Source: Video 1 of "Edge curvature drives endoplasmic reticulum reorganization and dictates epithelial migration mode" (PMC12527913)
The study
The authors make gaps of defined shape, size and edge curvature in cultured epithelial monolayers and ask how cells at convex, concave and flat edges behave, and how their internal structures are organised there.

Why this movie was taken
It is part of the basic description of the gap assay. MDCK (dog kidney epithelial) cells were seeded around a PDMS stencil and grown for 15–18 h to a confluent monolayer. The stencil was then lifted off, leaving a cell-free gap. The paper uses two shapes, notched rectangles and flowers; this is most likely the notched rectangle, since the next video is captioned as the flower. Bright-field imaging, single panel, no fluorescent marker; no drug treatment is mentioned. The printed clock runs from 0 to 360 min over 13 frames, so about 30 min per frame if evenly spaced. Scale bar 50 µm.

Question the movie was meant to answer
What do the cells bordering a gap of defined shape do after the stencil is removed, does the gap change in size or shape, and over what time?

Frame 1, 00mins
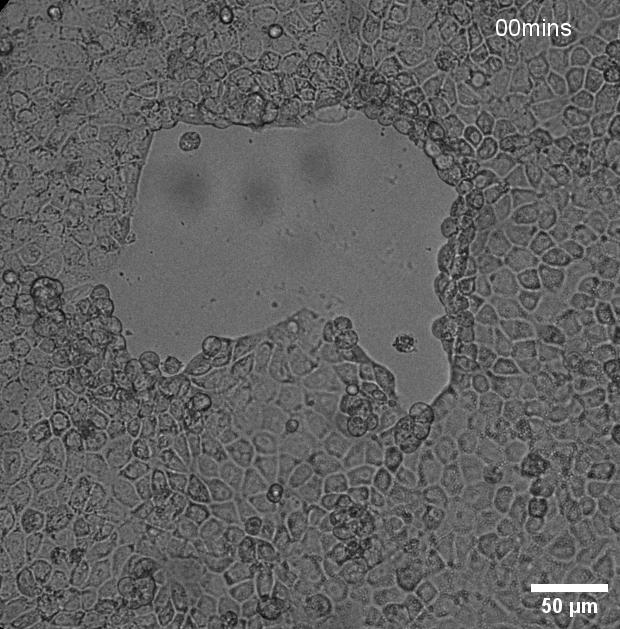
This is a sheet of MDCK kidney epithelial cells, tied together by cadherin junctions linked to actomyosin and gripping the substrate through integrin adhesions. A confluent sheet restrains its own movement. Free space releases that restraint, and in other MDCK work border cells advance by two means: they crawl on Rac- and Arp2/3-driven lamellipodia, or they pull on a shared actomyosin cable that tightens like a purse string. Crawling tends to dominate where the tissue bulges outward, cable contraction where the edge curves around the gap. The experiment tests this by giving one tissue edges of different curvature. Lifting off a stencil, unlike scratching, should injure few cells.

At time zero the sheet is confluent, with tightly packed polygonal cells around a bare gap roughly 220 µm across. A tongue of tissue juts in from one side, probably the notch, with two concave bays flanking it. Most border cells are still rounded and piled up, especially along the side nearest the narrower bay, as expected of cells that grew against a wall. Cells on the tongue are already flatter, and its tip thins into what may be an early lamellipodium. Straight stretches elsewhere probably still carry the stencil's outline. Neither cables nor polarity can be seen without labels. The few round cells inside the gap are loose or dying.

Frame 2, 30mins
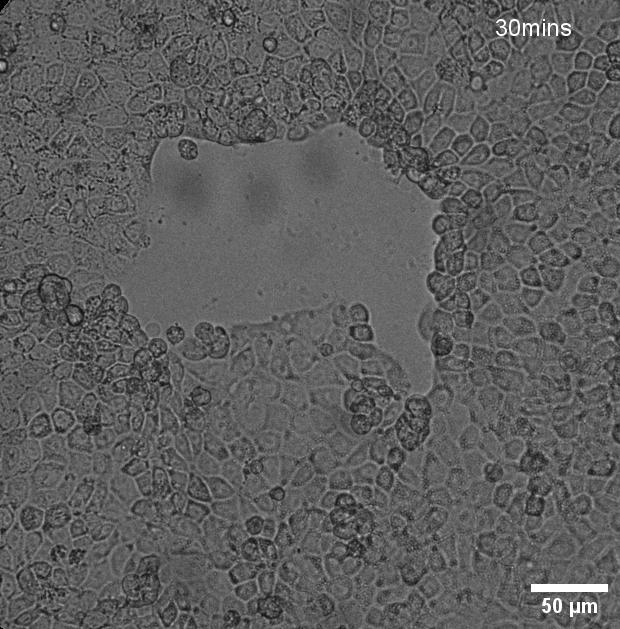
The border cells have started closing the gap within half an hour, covering about a quarter of its area by advancing roughly 10 µm along much of the rim and nearer 20 µm on the oblique edge opposite the tongue. On the side facing the tongue, movement reaches well behind the rim, falling from about 9 µm at the edge to about 4 µm some 50 µm back, while tissue more than 80 µm behind the tongue's tip hardly moved. This is sheet movement, so far concentrated near the edge. Much of the rim is still rounded and piled up, so the first push probably includes a crowded sheet relaxing into free space as well as active crawling.

Spreading is clearest on the tongue, where cells extend a thin, broad lamella. Its shoulders have advanced while the former tip has barely moved, so the point has blunted. The rim facing the narrower bay has put out a thin fan, probably a lamellipodium, and that bay is narrowing from both sides. The far corner has become a smooth arc, which fits tension along the edge, but bright-field cannot show a cable. The loose cell in the bay is gone; a dark round cell now resting on the facing rim may be the same one.

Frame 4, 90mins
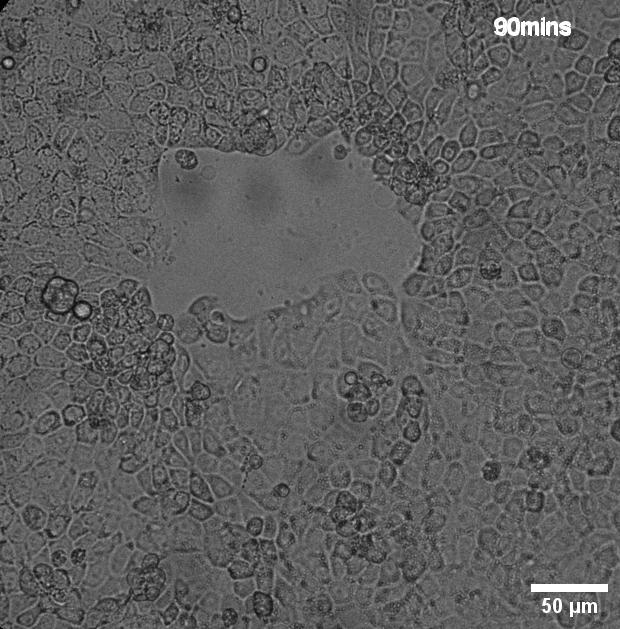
The two facing epithelial fronts have met and sealed the narrower bay, turning its free edges into tissue. By 60 min only a slit remained at its mouth; by 90 min tongue and opposite cells abut along a single border. Lamellae from both sides closed most of this 15–30 µm space within half an hour, while much of the other rim advanced only about 10 µm over the full hour. Short distance and crawling from both sides could explain this; cable tension at the closed end may have helped, but is not visible. Once in contact, the cells probably stop protruding and build cadherin junctions, removing the strongest concavity.

The rounded cells on the tongue's shoulder flattened by 60 min, and that shoulder has led the tongue's advance, so spreading contributes as well as displacement. Beside a cell fanning out near the other bay, the edge forms a smooth concave arc, consistent with tension between anchored cells. The remaining gap is now about 175 by 105 µm.

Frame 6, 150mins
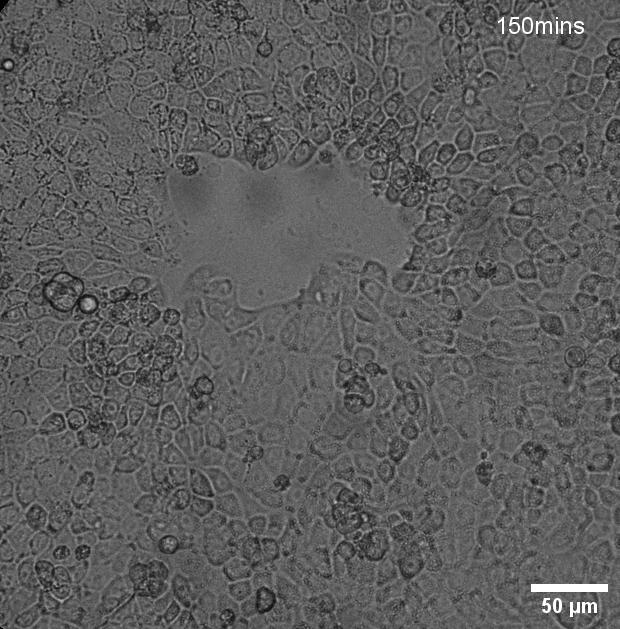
The tongue is now led by two groups of flat, crawling cells, with an edge under probable tension strung between them. The rounded cells beside the still-open bay have spread into broad lamellae and carried that shoulder forward about 20 µm, narrowing the bay. The opposite shoulder gained roughly 10 µm. The smooth arc between them moved only about 6 µm, nearly all before 120 min, so it has deepened. A taut cable could hold it smooth, but is not outpacing crawling here; shoulder cells pulling ahead may have shaped it instead.

Across the gap, the edge caught up at its sharp inward corner, mostly after 120 min, and reached the round cell lodged there. Concave sites therefore do not behave alike. The other rims gained only 5–10 µm, leaving a gap of about 155 by 95 µm. The former bay stays sealed and its seam blends into the sheet, supporting stable adhesion.

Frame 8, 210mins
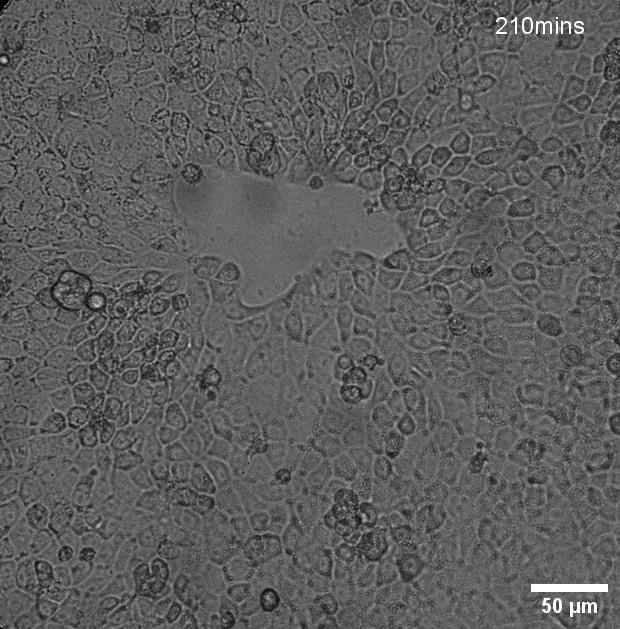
The second bay has now closed as well, so the tongue has merged with the tissue on both flanks and the gap is losing its notched outline. Lamellae beside this bay narrowed it to a thin cleft by 180 min, and by 210 min cells abut there. The leading cells now look more compact, probably because contact has curbed their spreading and junctions are forming.

The opposite rim advanced roughly 10 µm and changed from scalloped to nearly straight. Its inward corner has filled, and cells behind it lie elongated toward that point, suggesting local pulling or directed crawling. The round cell there moved almost 20 µm too, but it is probably loose: between 60 and 90 min it shifted about 33 µm across open gap, so its path need not measure the edge.

The tongue's concave arc has barely advanced, while its flank nearer the first bay gained about 10 µm. Its margin is now a thicker, smooth crescent, consistent with an edge under tension, but still no proof of a cable. The gap measures about 145 by 85 µm.

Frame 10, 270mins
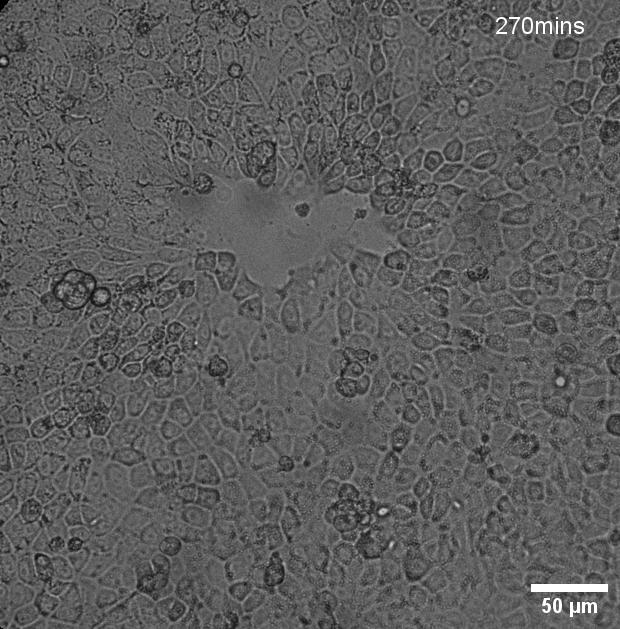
The slow concave arc on the tongue has begun to catch up, advancing about 12 µm while the flanking shoulders gained roughly 5 µm. The shoulder cells look compact and sharply bordered, probably because contact has limited their spreading. The arc stayed a smooth, narrowing U at 240 min, as a contracting cable could produce. By 270 min it is a more angular V, with a wedge-shaped cell extending into it, so crawling from its flanks probably contributes too.

Follower cells have joined in: tissue 150–190 µm behind the arc, nearly still until 240 min, then moved about 2 µm toward the gap in half an hour. In other epithelial sheets, motility also spreads backward from the free edge (PMC7235313).

The whole rim is converging. Cells behind the opposite rim have become wedge-shaped and point into the gap, as expected when a shrinking margin must hold fewer cells. The faint edge at the gap's far end has advanced too, perhaps 15–20 µm, leaving roughly 125 by 65 µm open. The loose round cell now sits well ahead of the visible rim.

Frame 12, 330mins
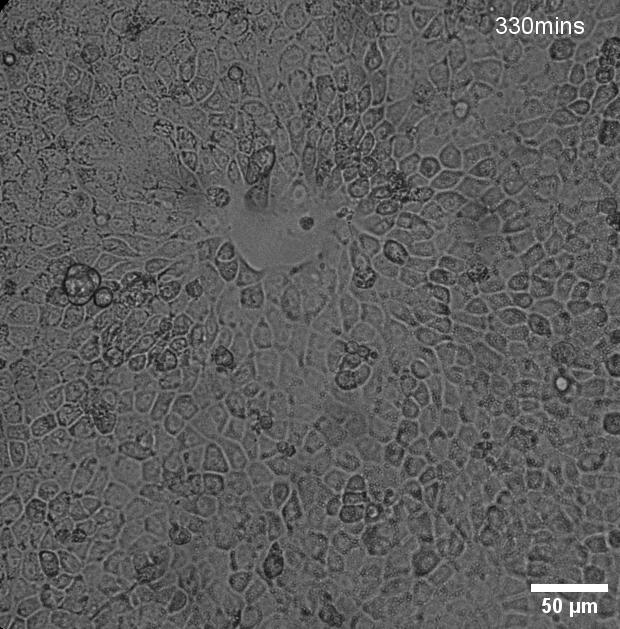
The sheet has nearly closed the gap, mainly by joining its edges at the end nearest the first, narrower bay. Cells there met across the narrow arm, mostly by 300 min, as spreading lamellae filled it. The far end, beside the second bay, also advanced about 20 µm, so the opening shrank to roughly 70 by 40 µm and became more compact. Where facing edges are close, contact probably removes free edge in a zipper-like way.

The tongue's arc kept its pace, gaining about 11 µm, and its angular V smoothed into a shallow U, lined partly by the concave side of a triangular shoulder cell. That smoothing fits edge tension, though an actomyosin cable remains unproven. Tissue 150–190 µm behind the arc now moves gapward at about 3 µm per half hour. Opposite, one dark cell stretched into a wedge about 15 µm into the gap, and a neighbour spread thin around its visible nucleus, so crawling continues alongside. On the tongue's shoulder a dark, rounded cell has newly appeared, perhaps dividing, being extruded, or a loose cell that has settled on the sheet.

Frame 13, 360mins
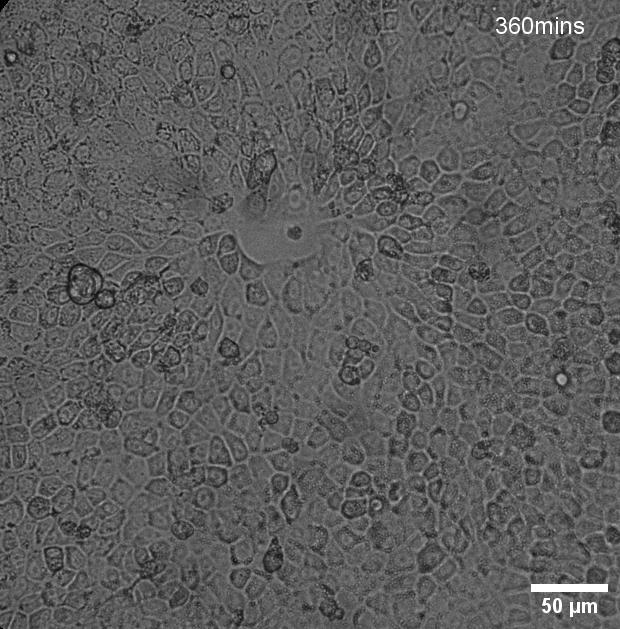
The sheet is in its last phase of closure, but the gap is still open after six hours, at roughly 55 by 33 µm, about 5% of its starting area. The tongue's arc gained only about 3–4 µm, against roughly 5–6 per half hour over the previous hour. Tongue cells 100–190 µm behind it moved about 3–4.5 µm toward the gap, as far as the arc itself, so this side advances as a collective flow rather than by its front row alone. The arc remains a smooth concave curve along the triangular cell, as an edge under tension would, but actomyosin is still unseen.

Opposite, the dark wedge cell and its thin neighbour advanced about 4–5 µm while tissue behind them moved about 1 µm or less, so there the front cells probably stretch and crawl. The lateral ends drew in too. The loose round cell moved about 10 µm, farther than the visible rim.

The dark shoulder cell looks smaller and granular without forming daughters, so death or extrusion is likelier than division, though a settled loose cell is not excluded. Overall, the notched gap became a small, compact opening: contact removed its narrow bays first, then the remaining rim converged.

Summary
The MDCK sheet closes a gap by turning free edge into cell–cell contact. In other work, its border cells crawl on lamellipodia or pull on an actomyosin cable, while junctions transmit motion to rows behind. Here, removing the stencil left rounded, crowded cells around a notched gap about 220 µm wide. By 30 min these cells were spreading and the rim had advanced 10–20 µm, removing a quarter of the area, probably by crawling plus relief of crowding. The narrower bay beside the tissue tongue sealed by 90 min, when about half the area remained, and the second by 210 min, both filled by lamellae. Between the tongue's leading cells, the edge formed a smooth concave arc that lagged until about 210 min, then advanced. From 270 min wedge-shaped cells pointed inward opposite the tongue, and facing edges joined at the end nearest the first bay by about 300–330 min. At 360 min about 55 by 33 µm remained open. Cells well behind the rim moved too, so closure was collective.

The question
Bordering cells spread, advance together and join where edges meet. The gap shrinks throughout, by about 95% of its traced area, and changes from a notched outline to a small, compact opening. Area is lost fastest in the first 30 min; the bays are gone by 90 and 210 min; 330 and 360 min show late convergence. The movie answers clearly that size and shape change. Timing is partly answered, because the gap is still open when recording ends. How edge curvature selects crawling or cable contraction is not answered: lamellae are visible, but smooth arcs only suggest tension, and this is one unlabelled gap. In the same study's LifeAct movies, a concave edge carries a bright continuous actin band and a convex one broad lamellipodia, which makes the tension reading plausible here.

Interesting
First, the tissue made its own curvature: the tongue, convex at the start, developed a concave arc between faster cells by 90 min, and it deepened until 210 min. Edges may therefore switch closure mode during closure. The shape change is clear, the switch a guess. Live actin and myosin imaging, with laser cuts of the arc, would test it.

Second, movement spread backward behind the tongue. Cells near its edge moved from the start, but tissue 150–190 µm behind the arc began to move clearly only after about 240 min, reaching 3–4 µm per half hour, while tissue behind the opposite rim moved early and then nearly stopped. A backward wave of motility is known from other epithelial sheets (PMC7235313). I am fairly confident of the movement, not its cause. Traction microscopy, or Rac inhibition in rear or front cells only, would show whether followers pull or are pulled.

Third, a dark round cell appeared on the tongue's shoulder by 330 min and was granular by 360 min, where facing edges had recently joined. Crowding could cause extrusion, but one cell may be coincidence, or a loose cell that settled there. A caspase reporter across many gaps would test this.

